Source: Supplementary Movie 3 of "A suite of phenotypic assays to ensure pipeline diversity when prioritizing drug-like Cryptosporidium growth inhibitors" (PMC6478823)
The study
The authors infect the human ileocecal adenocarcinoma line HCT-8 with the parasite Cryptosporidium parvum (Iowa isolate) and build assays to sort growth inhibitors by how they affect the parasite in culture. Inside host cells the parasite lives in parasitophorous vacuoles.

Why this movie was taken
It is the treated half of a pair; the companion movie shows the DMSO vehicle. Near-confluent HCT-8 cells were infected, washed gently 3 h later to remove oocyst shells, and given the allopurinol-based compound C-1 (MMV403679) at 2 × EC90 (1.3 µM). Live transmitted-light microscopy, single grey panel, no fluorescent marker; 40× dry objective, tiled 2 × 2 images. The printed clock runs from 0:00 to 3:00 h over 13 frames, about 15 min apart (the methods say 20 min). Clock zero is probably the start of filming; its time after infection is not stated. Scale bar 10 µm.

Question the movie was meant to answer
What happens to the parasitophorous vacuoles over time in the presence of C-1?

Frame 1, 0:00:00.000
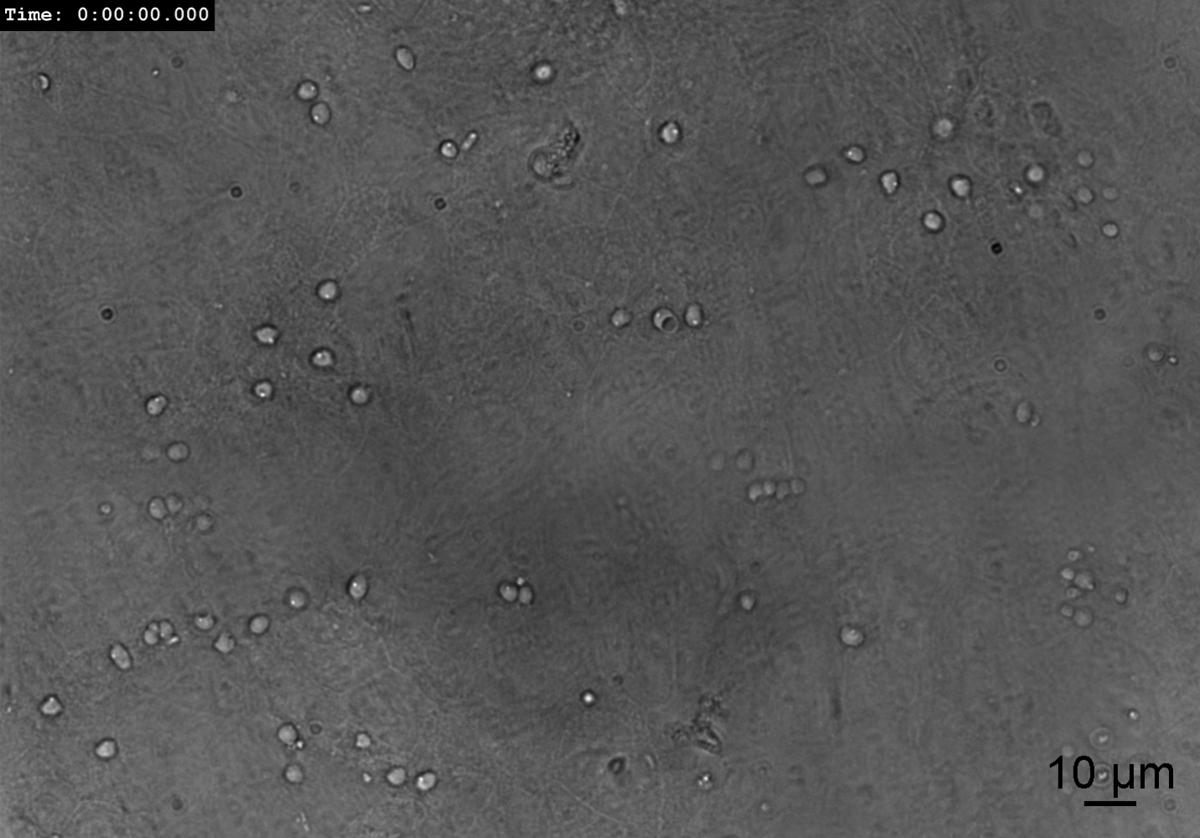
The filmed system is a layer of HCT-8 intestinal epithelial cells carrying *Cryptosporidium parvum*, with the parasites visible as smooth, refractile round bodies about 3–5 µm across. Their contrast comes from refractive index alone, so stage and viability cannot be read directly, and some small dark dots or pale bodies could be debris or leftover oocyst material.

From other work, a sporozoite that invades is wrapped in host apical membrane. This leaves it in a parasitophorous vacuole that is intracellular but extracytoplasmic, anchored on host actin, with a feeder organelle at the interface (PMC12782386). There it rounds into a trophozoite, grows, divides its nuclei and becomes a meront, whose merozoites burst out and invade neighbouring cells. C-1 could stall that growth, block egress, or kill parasites and collapse their vacuoles; following individual vacuoles should help separate these.

At clock zero the infection is well established: dozens of vacuoles sit singly, in pairs and in small clusters on a continuous host layer. Most look rounded and intact, many with one bright granule, possibly a residual body or dense inclusion. Where the stitched image tiles meet, single vacuoles appear twice, often with one copy fainter, so the apparent row of four is really one touching pair; other faint vacuoles probably lie at other focal heights. No merozoites are clearly resolved, and a single frame cannot show any drug effect.

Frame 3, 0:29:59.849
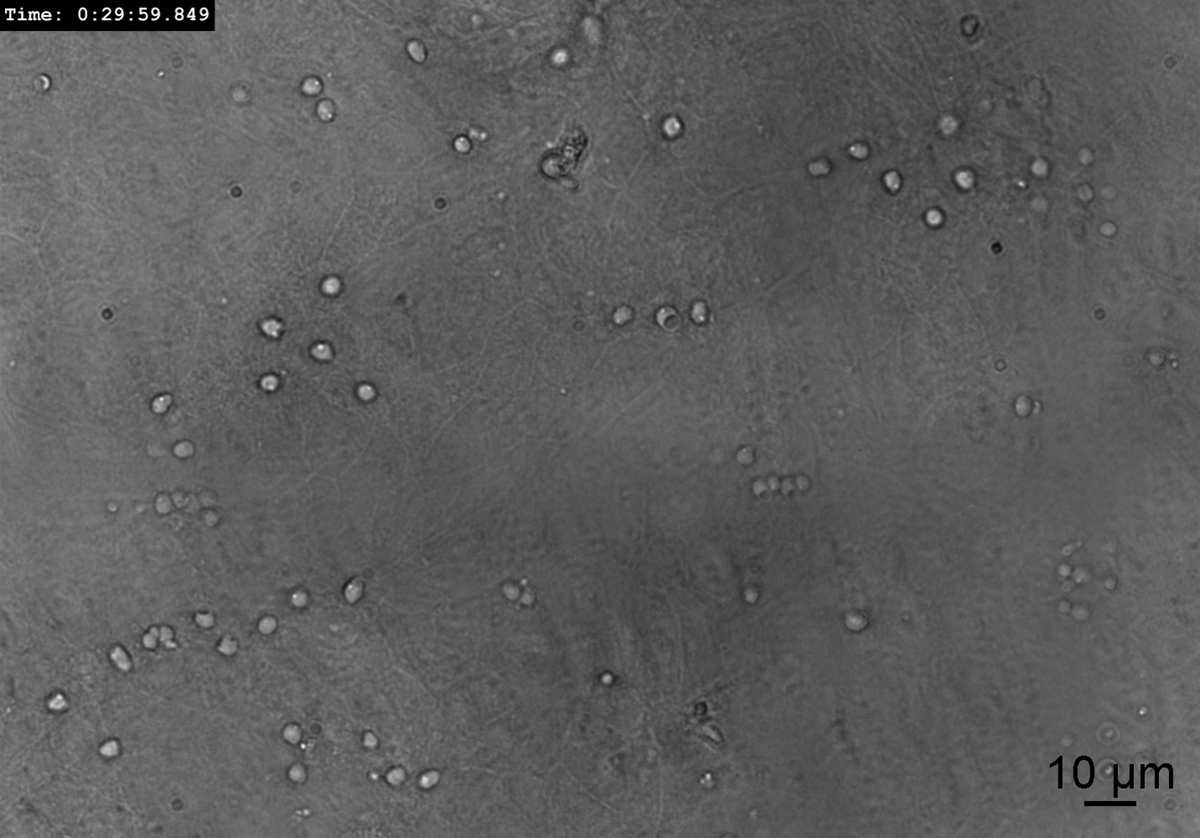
The infected epithelium holds steady over this half hour: the parasites stay in their vacuoles and nearly every one can be followed, with no clear egress, swelling or collapse. The group of five on one patch of host cells keeps its spacing, rounded outlines and most of its bright inclusions, while the touching pair doubled at the tile seam and the vacuole with a crescent-shaped gap also persist.

The vacuoles do shift, mostly by about 1–3 µm, with close neighbours moving together but different patches moving by different amounts. Host cells are probably shuffling within the layer and carrying their anchored, non-motile parasites along. The small dark dots stay exactly in place, so they are probably on the glass or optics rather than leftover oocyst material as I suggested.

Beside one vacuole, a short rod becomes a pair of small granules; it could be a zoite or debris. C-1 causes no rapid vacuole destruction here, but slower inhibition or death without lysis would look the same.

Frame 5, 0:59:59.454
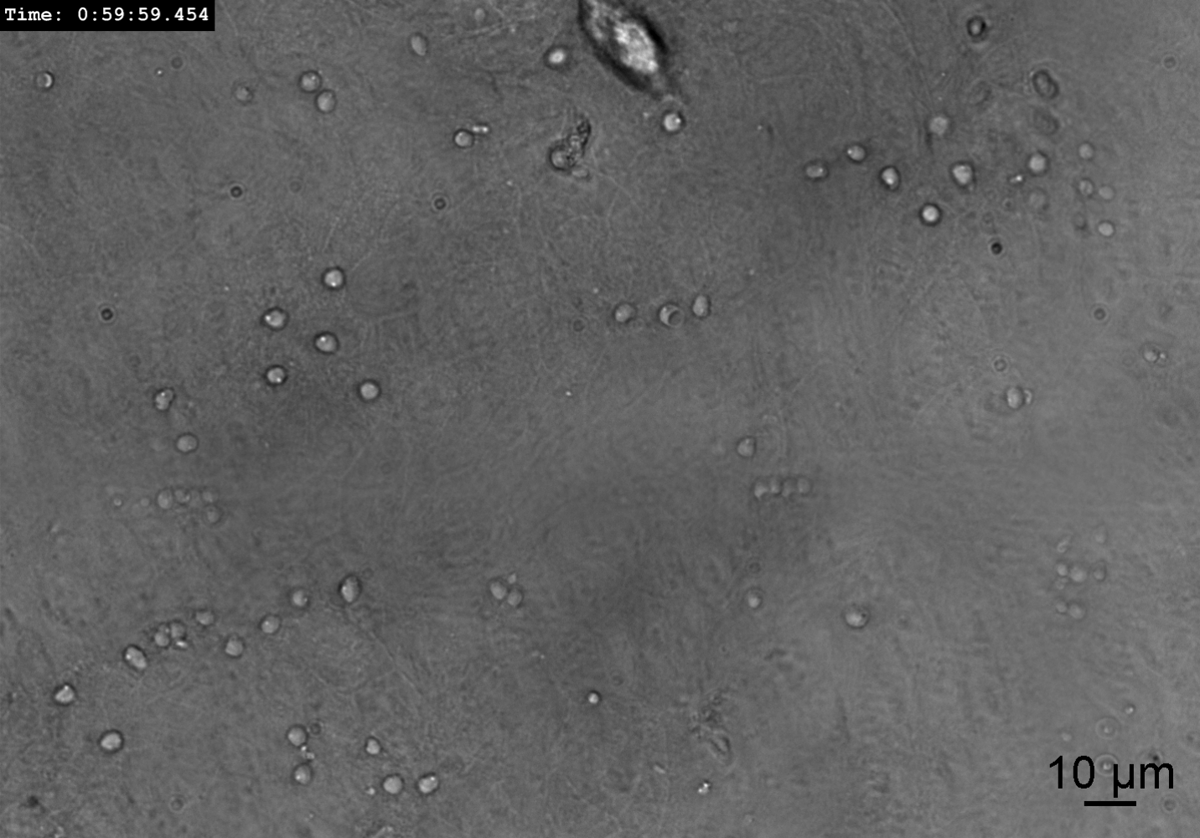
A host-cell-sized body moves in beside the infected layer while the parasites stay put. This refractile spindle, about 25 µm long and 10 µm wide, advances roughly 1 µm per minute, and the vacuoles beside it barely move. It is probably a retracting, dividing or dying HCT-8 cell riding above the layer; nothing links it to C-1.

The vacuoles remain intact, and I see no clear egress, growth or collapse. In the group of five, several bright inclusions change position within their vacuoles, one crossing to the opposite side. They may be loose granules in fluid or on a turning parasite; either motion could be passive, so it does not prove viability.

Neighbouring host patches still carry parasites by up to about 3 µm, some in opposite directions. One small body shifts nearly 5 µm, perhaps because it is loosely attached. The granule pair I thought might be a zoite looks rod-like again, favouring a tethered particle changing orientation over parasite development.

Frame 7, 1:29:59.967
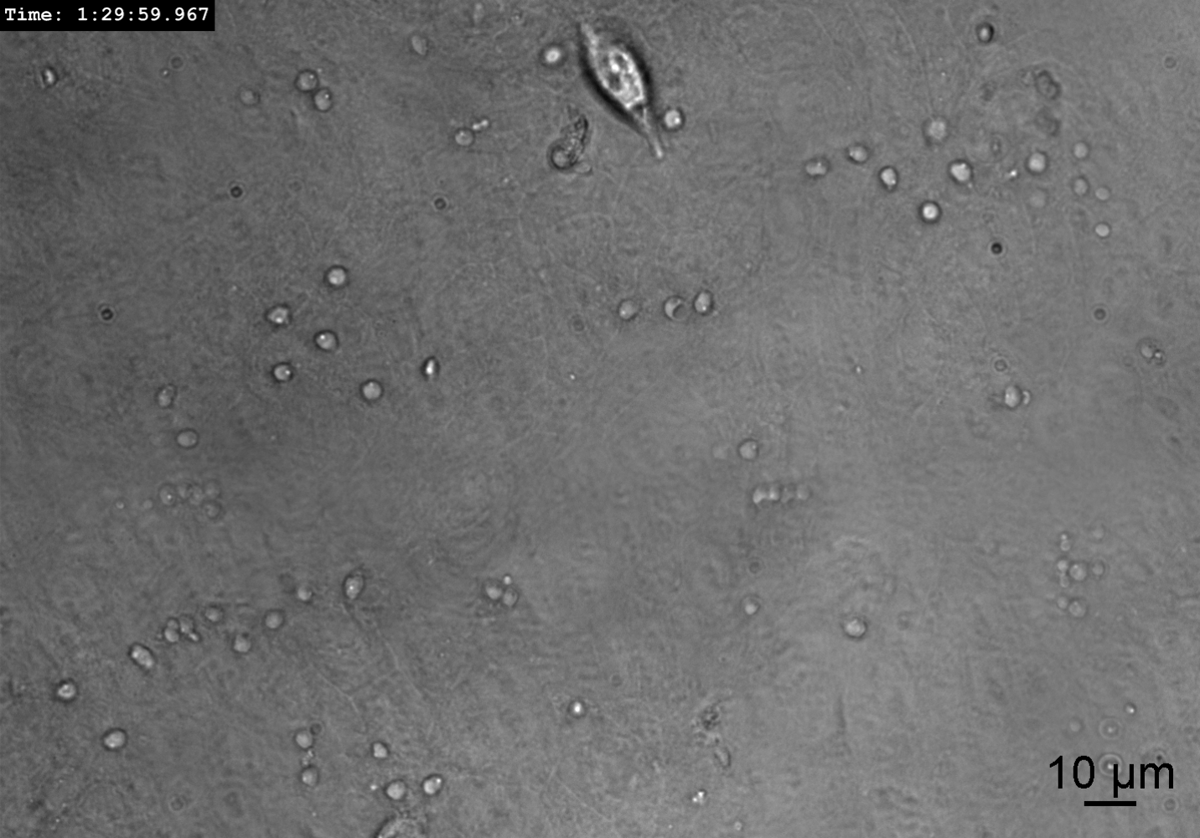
The vacuoles hold through another half hour in C-1, while a host cell migrates past them. The spindle body advances about 6 µm, slower than before, and extends a thin tapering process about 10 µm long past a neighbouring vacuole that stays put. This polarised shape favours a living, probably motile HCT-8 cell over the dying or dividing cell I considered.

The group of five remains rounded and intact, and the row of three and the pair doubled at the tile seam persist, with no clear egress or collapse. Host patches keep shuffling: one carries its parasites about 2 µm together. Some vacuoles look fainter, probably from drifting out of focus.

Two bodies deserve following. One round crescent-bearing body narrows to a slit, which could be collapse, but turning or a folding oocyst shell fits too. A bright lens-shaped body about 4 µm long appears beside the group of five within the last quarter hour. No neighbouring vacuole has emptied, so it more likely drifted in than egressed there; a free zoite or debris remains possible.

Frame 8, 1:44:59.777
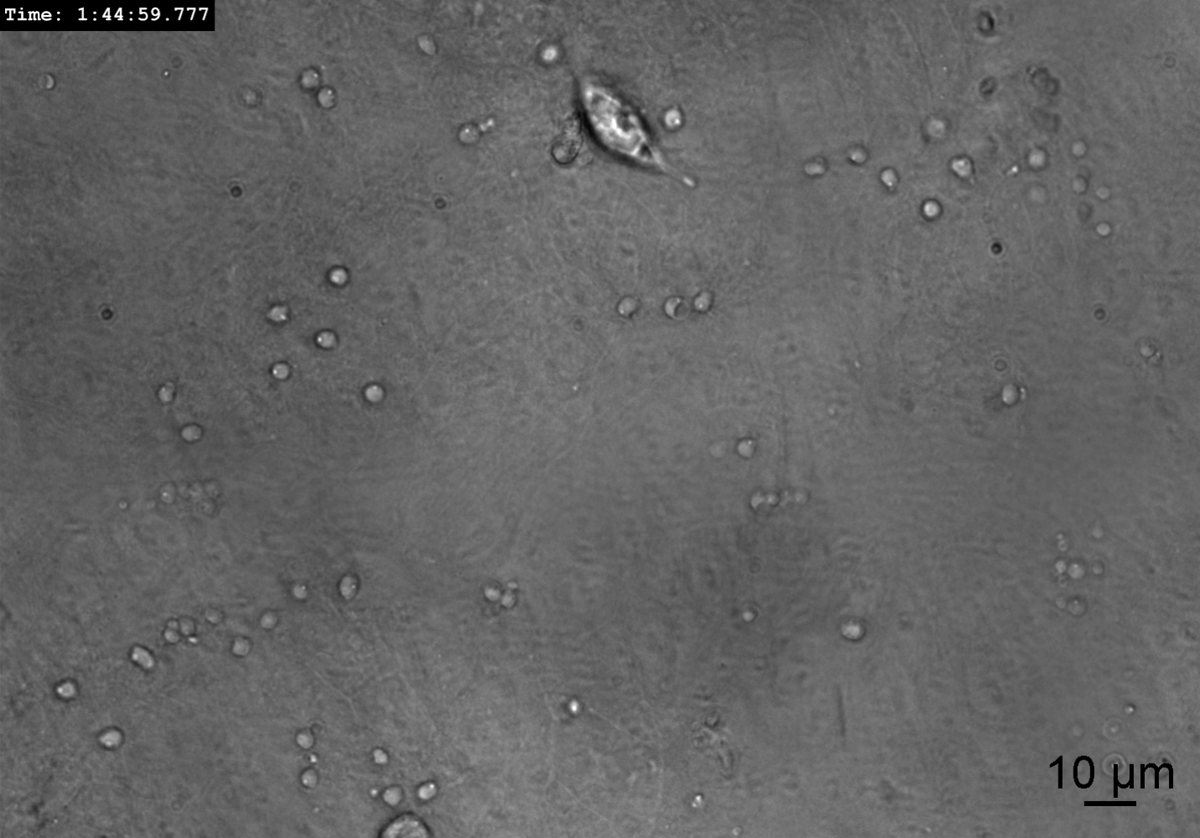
The spindle-shaped host cell keeps crawling, which supports a living, motile HCT-8 cell. Its body and leading process both advance about 8–9 µm, a little faster than over the last half hour, while the trailing end stays drawn out thin. It now overlaps the irregular granular body alongside, yet the two nearby vacuoles hardly move, so the cell probably slides over or past them. A second refractile body, about 10 µm across, moves further into view at the lower edge, and could be a rounded host cell.

The parasites remain in intact vacuoles: the group of five, the row of three, the pair doubled at the tile seam and the scattered singles all persist, with shifts of about 1 µm and no clear egress or collapse.

Both bodies I flagged now argue against parasite events. The slit is again a round body with a crescent, so it probably turned rather than collapsed. The bright lens is gone, which favours something loose drifting through, though a free zoite remains possible.

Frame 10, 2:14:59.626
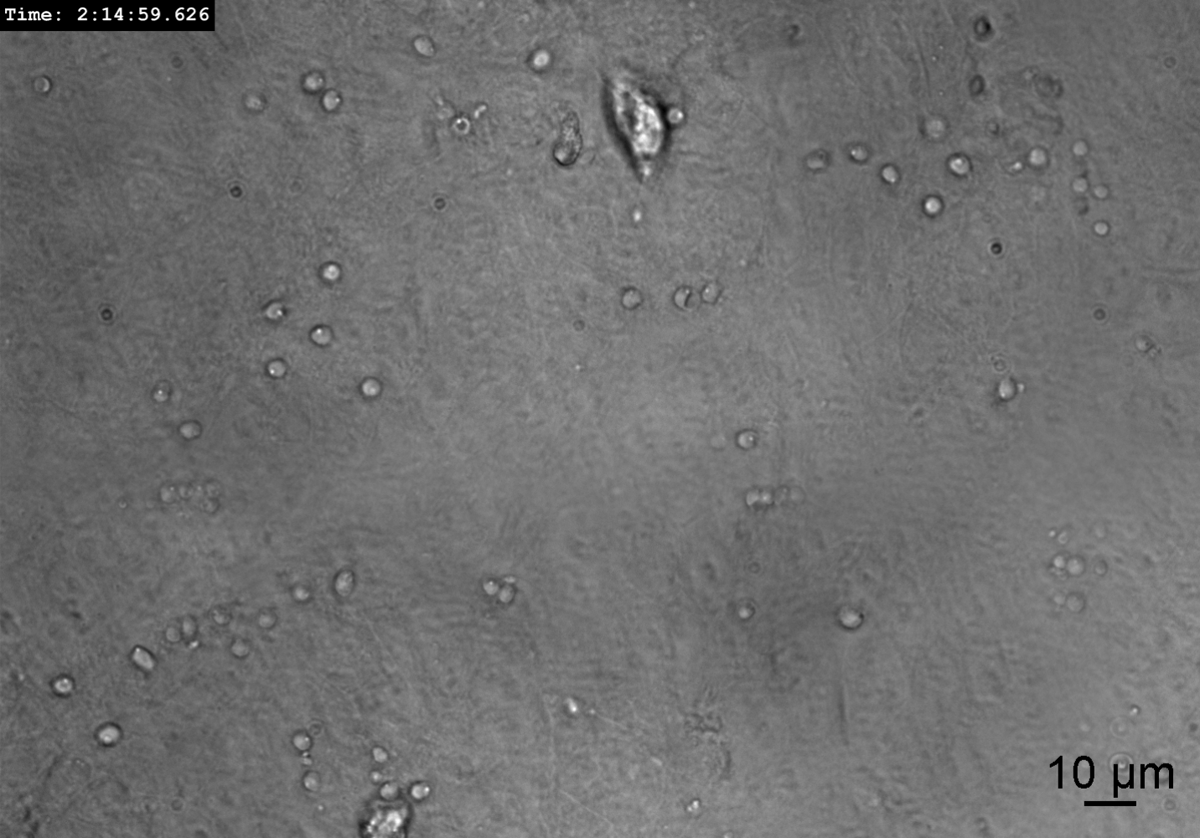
One parasite changes inside its vacuole without clearly leaving it, the first marked parasite change in this movie. The vacuole beside the granule pair was smooth at 1:45; by 2:00 its contents are lumpy, and by 2:15 its centre has lost its brightness, leaving a bright ring with one granule inside an outline still about 4 µm across. The parasite is probably degenerating or reorganising in place, with fluid or a cavity at its core. The granule pair remains on one side, as it has all along. A pale blob about 3–4 µm across with a small granule appears on the other side at 2:15, perhaps a host bleb. No separate crescent-shaped merozoites are visible, although a release between frames could be missed, so this is weak evidence for egress under C-1.

Other vacuoles persist, including the group of five, the row of three and the pair doubled at the tile seam. Another bright, lens-like body is visible near the group of five only at 2:00, again probably something loose passing by.

The spindle host cell reverses: by 2:00 it has withdrawn its long process and pulled its body back by roughly 7–10 µm, leaving a small pale fragment ahead of its tip. It then advances again by 2:15, shorter than before, while the vacuole it touches stays put. The body at the lower edge becomes granular and irregular, perhaps a host cell rounding out or deteriorating.

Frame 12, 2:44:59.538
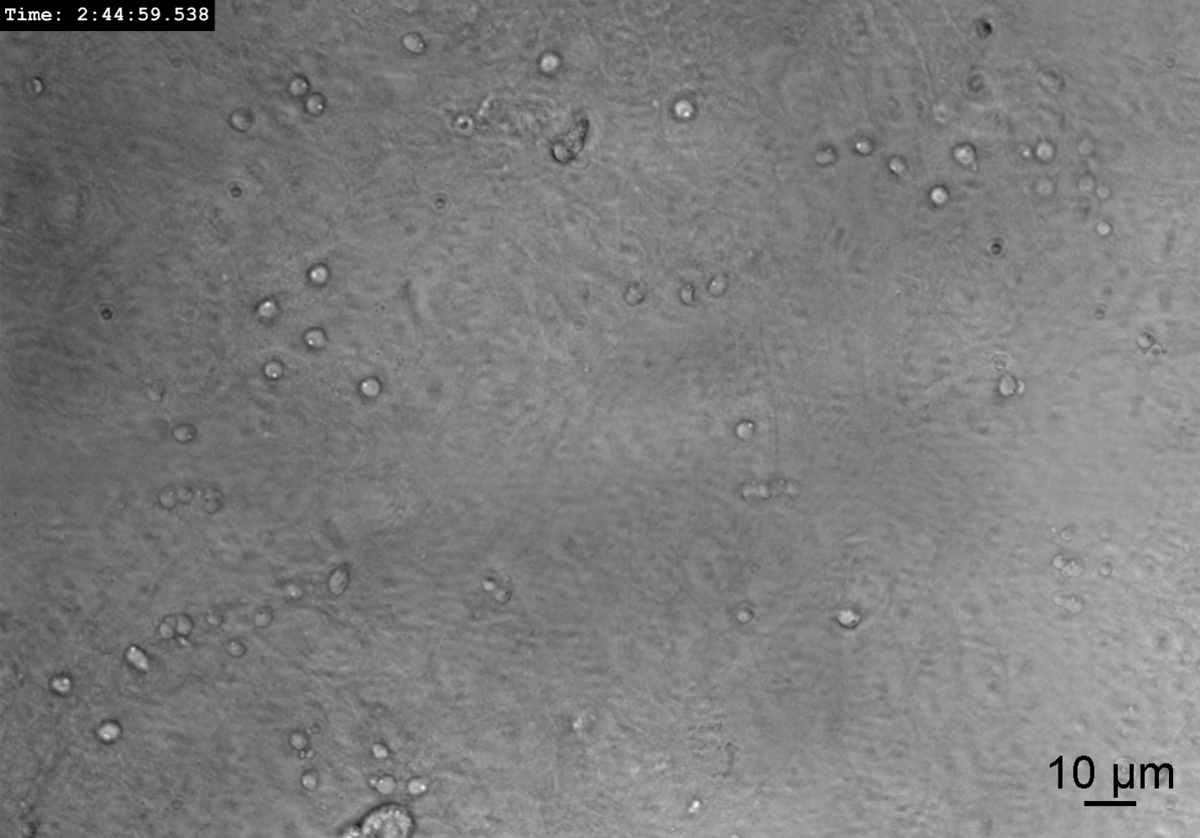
The altered parasite stays in place as a ring with a hollow-looking centre, which argues against a vacuole that has emptied. Its outline remains about 4 µm across and its granule keeps its position through both quarter hours. The pale blob seen beside it is gone by 2:30, while the granule pair bends into a short hook and then straightens. I see no free merozoites nearby and no new vacuole, so degeneration or reorganisation inside the vacuole fits better than egress, though neither is proven.

A second, smaller change occurs elsewhere: a dense, very bright body about 2–3 µm across, compact until 2:15, becomes a loose cluster of granules about 5 µm wide by 2:30. It is brighter than the other vacuoles, so it may be a dying parasite or debris breaking up.

In a cluster near a tile seam, a vacuole turns lumpy over the second quarter hour; it appears twice because of the stitching, so this is one event. A small body has moved against it and may add to the lumpy look, while a neighbour stays round. Most parasites, including the group of five, remain intact.

The spindle host cell disappears by 2:30, too fast for its earlier crawl to carry it out of view. It probably detached, so its last shortening may have been loss of adhesion; the vacuole it touched stays. The granular cell at the lower edge has a smooth, rounded border by 2:45.

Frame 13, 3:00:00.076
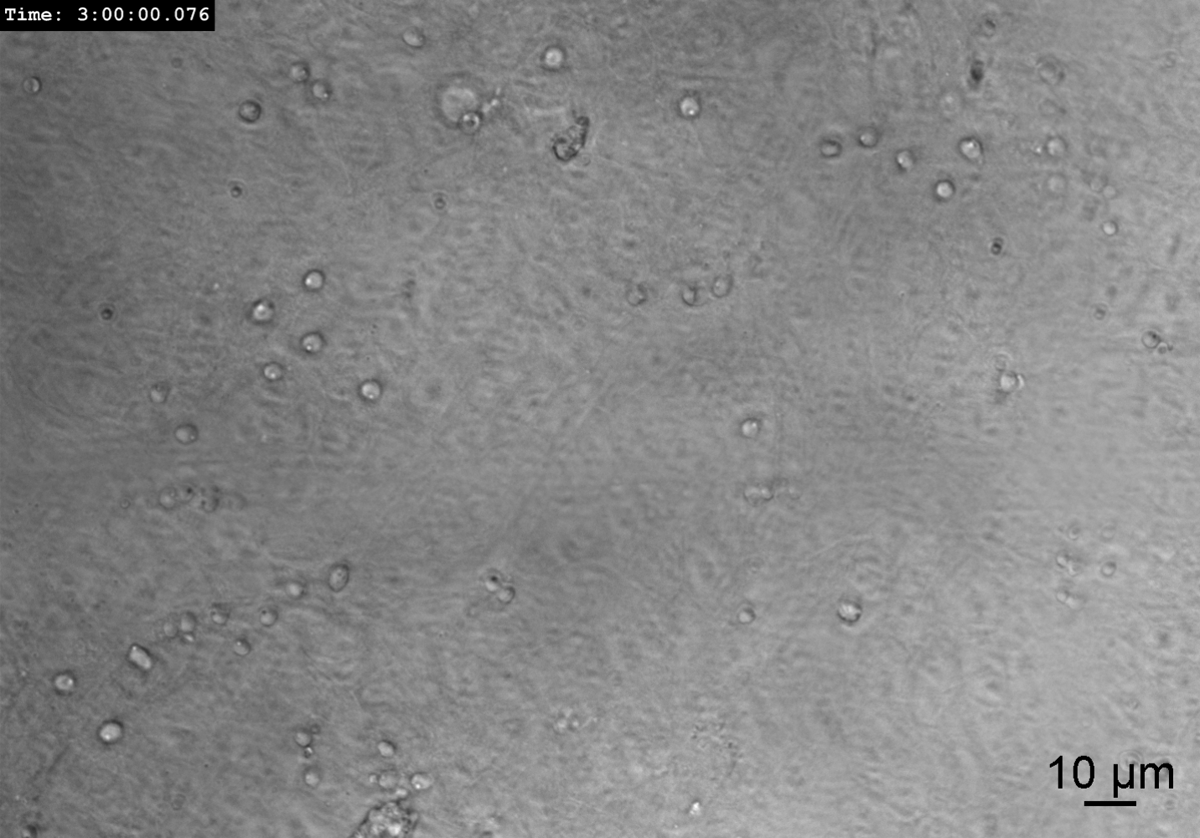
The host cell beside the altered parasite probably loses control of its membrane and volume: a clear, rounded body about 7–8 µm across appears against the ringed vacuole within 15 minutes. A swollen bleb fits best. The ringed parasite is still in place with its granule, so the swelling comes about an hour after the parasite began to change and is not accompanied by visible merozoites. A parasite degenerating in its vacuole could injure its host cell, but so could an egress missed between frames, and the host may be failing for its own reasons.

The granular host cell at the lower edge loses its smooth, rounded border and becomes irregular again, so that border was perhaps a transient bleb on a failing cell.

The lumpy vacuole doubled at the tile seam stays irregular while its round neighbour persists. Many other vacuoles now look dimmer, with their typical core contrast down to about 60% of its value half an hour ago, and a few show small dark pits. The background texture and brightness of the whole layer change with them, so focus or lighting probably explains much of this, and I would not read it as parasite death.

The group of five and most singles remain intact. Over these three hours C-1 causes no mass egress or vacuole collapse, only a few late changes.

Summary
HCT-8 epithelial cells carry *C. parvum* in parasitophorous vacuoles, which are known from other work to be intracellular but extracytoplasmic, with a feeder organelle at the host interface (PMC12782386). Through 1:45 in C-1, nearly all parasites remain rounded, refractile and traceable. Host patches probably carry them by a few micrometres, while inclusions change position inside some vacuoles. A spindle-shaped host cell, in view by 0:45, crawls past vacuoles without displacing them, pulls back by 2:00 and is gone by 2:30, probably detached.

From 2:00, one parasite becomes lumpy and then ring-shaped, with a hollow-looking centre, inside an outline that stays about 4 µm across. No merozoites are seen around it, and by 3:00 a clear body 7–8 µm across, probably a host bleb, lies against it. By 2:30 a small, very bright body breaks into granules, and by 2:45 one vacuole in a cluster looks lumpy. The group of five and most singles persist to 3:00, when focus and lighting also shift and many vacuoles dim. Vacuoles along the tile seams appear twice, so they must not be counted as separate parasites.

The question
In C-1, most vacuoles persist in place for three hours, without obvious growth, mass egress, collapse or clear new vacuoles; comparing 0:00, 1:45 and 3:00 shows this, especially in the group of five. One parasite changes inside its vacuole from 2:00, but I see no clear rupture with release.

The DMSO companion shows the contrast. There, tracked positions that still match a round, intact vacuole fall from 37 to 7 of 49 over three hours. In C-1 they fall from 39 to 27 of 40, mostly after 2:15 as the image dims, so the later loss is probably overstated. In DMSO, clear swellings about 12–14 µm across replace two vacuoles within 15 minutes, and in the paper's egress movie short crescent-shaped zoites and a clear swelling appear together. Neither pattern is matched in C-1.

The movie therefore supports a block or delay of egress under C-1, with the vacuoles retained. It cannot show whether the parasites inside are alive, stalled or dead, and it is one field per condition. Parasite age also matters: in HCT-8 cells, meronts took a mean of 12.6 h from invasion to egress (PMC9015140), and the infection age here is unstated.

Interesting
1. One parasite hollows out inside its vacuole and an apparent host bleb follows about an hour later. A degenerating parasite may injure its host cell locally. I am confident of the change in the contents, but not of its cause or its link to the bleb. Imaging every minute with labelled parasites and host membrane, plus a dye for membrane damage, would test it.

2. Bright inclusions change position inside intact vacuoles, one crossing to the opposite side by 1:00. The contents may be fluid, or the parasite may turn. I am fairly sure of the movement, not of its cause. Faster three-dimensional imaging with a parasite membrane label, in live and killed parasites, would separate these.

3. Most vacuoles look alike throughout, yet a few change late while close neighbours do not. Parasites under similar drug exposure may differ in stage or susceptibility. Confidence is low, because few vacuoles change and focus drifts. Nuclear stage markers, a viability reporter and drug washout on tracked vacuoles, with DMSO controls, could test this.

